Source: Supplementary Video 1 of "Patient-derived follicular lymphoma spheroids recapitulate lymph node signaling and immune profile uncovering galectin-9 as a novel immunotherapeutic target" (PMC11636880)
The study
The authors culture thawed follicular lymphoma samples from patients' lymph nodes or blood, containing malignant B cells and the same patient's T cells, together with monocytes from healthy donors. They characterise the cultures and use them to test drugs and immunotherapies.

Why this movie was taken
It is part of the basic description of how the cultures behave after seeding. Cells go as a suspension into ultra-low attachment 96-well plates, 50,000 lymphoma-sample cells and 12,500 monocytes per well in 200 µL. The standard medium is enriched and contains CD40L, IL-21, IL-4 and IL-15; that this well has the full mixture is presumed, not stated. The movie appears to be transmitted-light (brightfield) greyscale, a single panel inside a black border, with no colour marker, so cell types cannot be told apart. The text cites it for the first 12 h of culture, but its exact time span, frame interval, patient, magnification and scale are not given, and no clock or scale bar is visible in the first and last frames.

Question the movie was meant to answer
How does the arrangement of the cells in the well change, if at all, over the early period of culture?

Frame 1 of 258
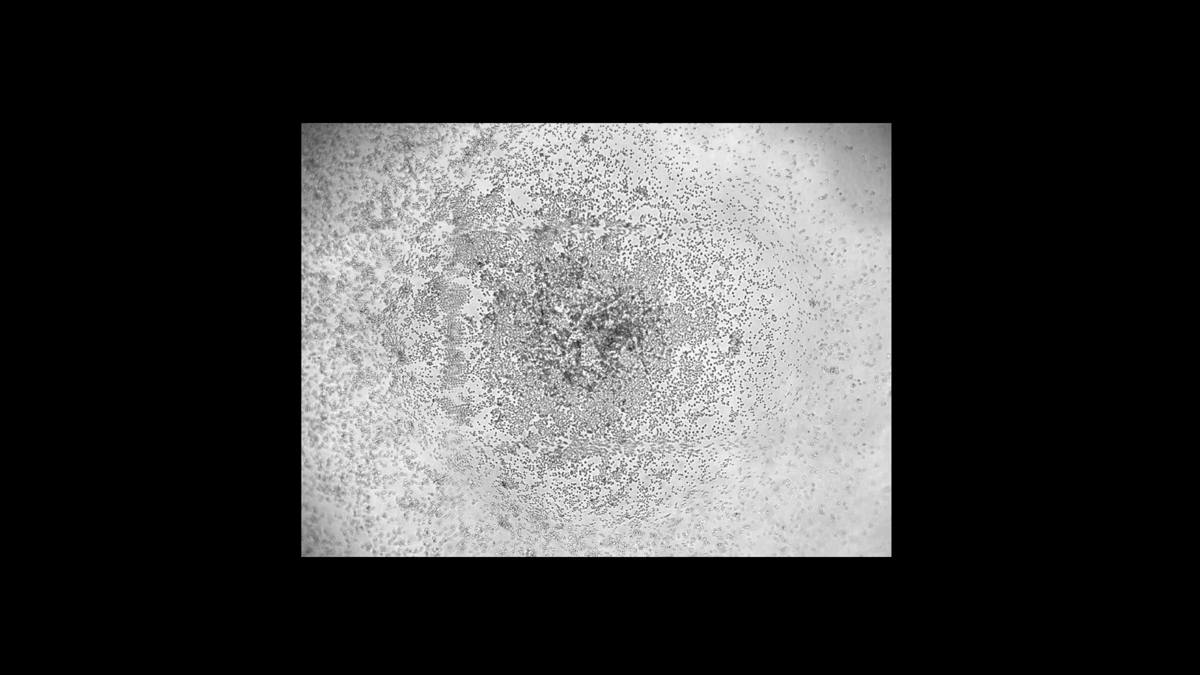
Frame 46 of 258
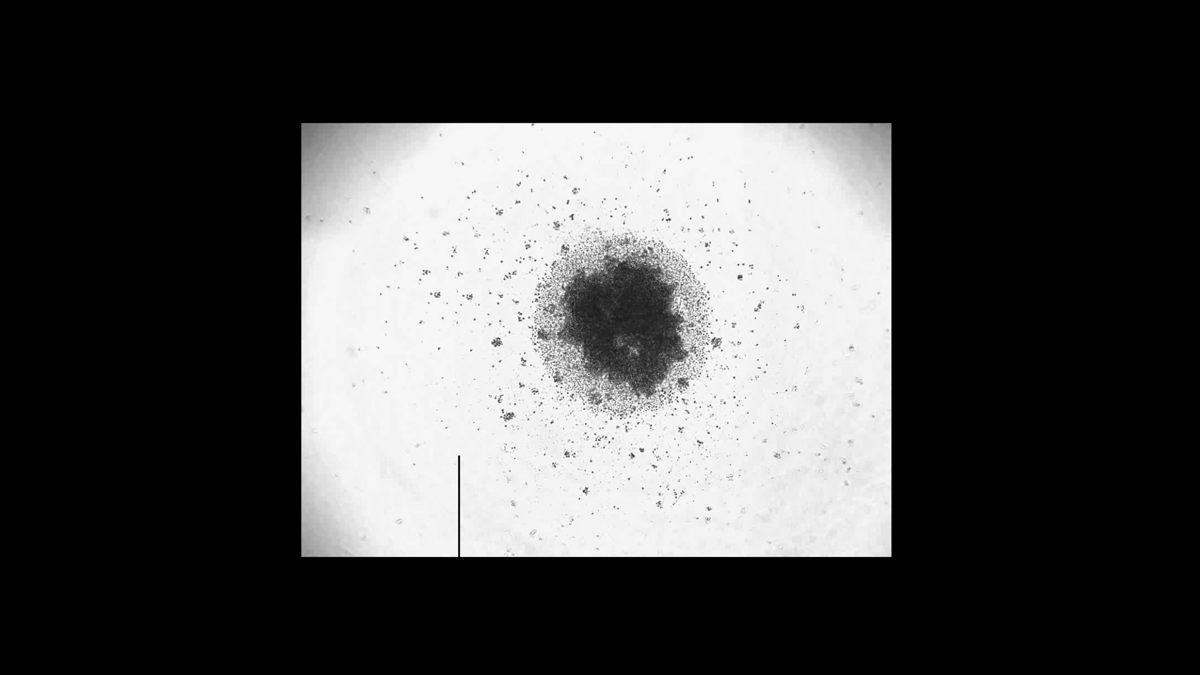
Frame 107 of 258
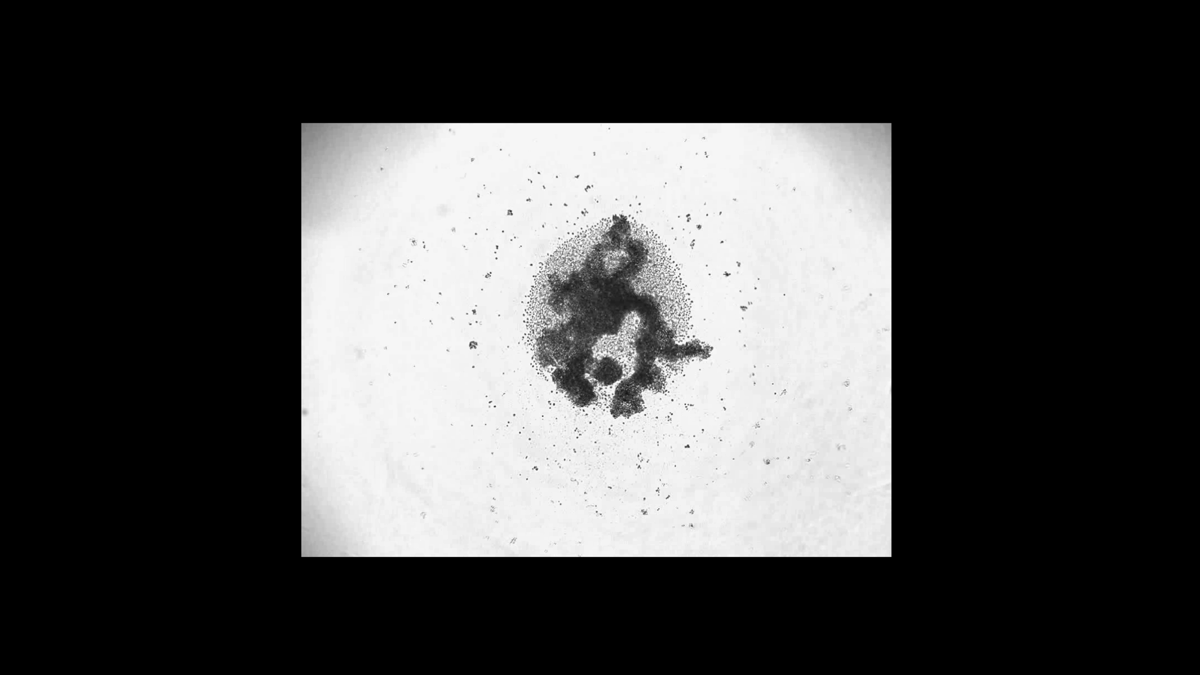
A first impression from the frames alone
Compaction passes through an open, branched network instead of shrinking steadily. Seen: the lobed, nearly solid core of frame 46 is replaced at frame 107 by a network with thick arms, two large gaps and greater reach. The earlier notes record similar dense area at both stages, then a solid block at frame 167 and a smaller rounded mass at frame 227. Known: many spheroids go from a loose aggregate to compaction with falling projected area. Inference: a weakly joined sheet or pile may rupture under cell-generated tension and later heal as adhesion strengthens, a dewetting-like step. A one-off disturbance of the plate between stills could also have torn a loose pile that then recovered, and the movie cannot exclude this.

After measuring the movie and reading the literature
Lymphoma cell pile opens before rounding up
In one well, one of four stills shows the central pile of lymphoma cells as an open, branching mass, lying between stills where it is compact; why it opened cannot be told from this movie.

The decisive tests, replicate wells imaged often and unmoved, a deliberate knock, and blocking contraction, cannot be run on this movie. The cause of the shape change is therefore untested.

Lymphoma, T cells and monocytes sink in a low-attachment well and must turn a loose sediment into a ball. The movie is five held stills of one well. After the scattered first still the central mass is nearly filled, then open and branched, then a block, then rounded: one open still of four. Solidity runs 0.89, 0.53, 0.86, 0.96, and the open still is lowest in all six settings.

That still has a display fault: it is 2.8% larger, and its left and top parts are about 30 px out of place. The mass lies almost wholly in the consistent centre block, and its curved arms do not follow seams. Loose cells match the stills before and after, so it is the same well. After correction its centre has not moved and its hull is 1.55 times larger. Dark area changes by -15% to +9% depending on threshold.

The culture did not spread. The patch of core plus skirt kept its area within 5%, and 98% of the network lies where cells already lay. Dark material was redistributed, and the gaps still hold a thin layer of cells.

Did something jolt the well? Across the wider well, 124 of 330 loose cells keep their place against 7% by chance, which argues against a whole-well swirl. But most do not, fewer persist than in later intervals, and beside the core only 13 of 88 do, close to chance. A local disturbance of the pile is therefore a live rival. An apparent match between the later gap and an earlier pale spot also failed a rotation test.

My best reading, by inference and at about 0.55, is that the dark mass was a weakly bound pile which regrouped into strands that later retracted and fused. The reader's rupture-and-heal picture is possible but has no direct support.

The paper says clustering occurred within 12 h and shows finished spheroids. The nearest study reports lymphoma lines aggregating and then compacting. Early holes in spheroids and hole opening followed by rounding in muscle-cell sheets are known. What is left is a filled-looking pile followed by an open stage at constant footprint, seen once. The other video cannot test it.

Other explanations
1. A disturbance confined to the loose pile, by plate movement, flow or handling (about 0.32). For: unknown handling between stills; cells within 125 px of the core are near chance persistence, 13 of 88; persistence is lowest in this interval. Against: the wider well was not swirled, 124 of 330 loose cells stay put; centroid and footprint unchanged. Not excluded.
2. Focus or exposure makes a thin layer look open (about 0.07). For: z-stacks were taken. Against: single cells are sharp in the gaps; the largest gap goes from grey level 58 to 183 and back to 52.
3. Stitching creates the shape (about 0.03). For: a real 30 px tile fault. Against: the core lies almost wholly in one consistent block and its curved arms do not follow seams.
4. Different well or shuffled still (about 0.03). Against: loose cells and plate marks in 107 match 46 and 167; loose-cell counts fall in the displayed order.

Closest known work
Nearest: PMC8036410 (opened): follicular-type lymphoma cell lines in ultra-low attachment wells, imaged live from centrifugation to day 1; they aggregate, then compact with falling size. Same platform and compaction; no open network in the passages read; cell lines, 2,500 cells in the live imaging, and a spin step.
PMC6023212 (opened): 5-minute imaging of over 700 microwell spheroids; holes lacking cells often appear at the initial stage and were filled before measurement. Transient holes are therefore known.
PMC10008632 (opened): smooth muscle sheets on fibronectin open holes by contraction and round up like dewetting; mechanism analysed, but on an adhesive surface.
PMC10244172 (opened): same group's mantle cell model, spheroids within 24 h; no intermediate shape in passages read.
PMC10448932 (opened): leukaemia spheroids, area and core fraction after a 24 h formation step.
PMC7787963 (opened): fibroblasts in U-bottom wells assemble then compact.
Left as new: a filled-looking pile shown before an open stage, at constant footprint, in one primary lymphoma co-culture.

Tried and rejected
First segmentation merged the core with the black border. A single affine fit wrongly moved the frame-107 core 29 px left; two tile offsets explain the field and the core is then unmoved. The particle counts of a check used that wrong fit and are replaced by a check. High correlations among frames 46, 167 and 227 were partly driven by the black line at x about 155. Growth of the large gap from the pale spot in 46 failed the rotation test: rotated null at or above observed in 25%. My earlier claim that nearby loose cells stayed in place is withdrawn: beside the core persistence is near chance. Frame 1 could not be registered to later stills.

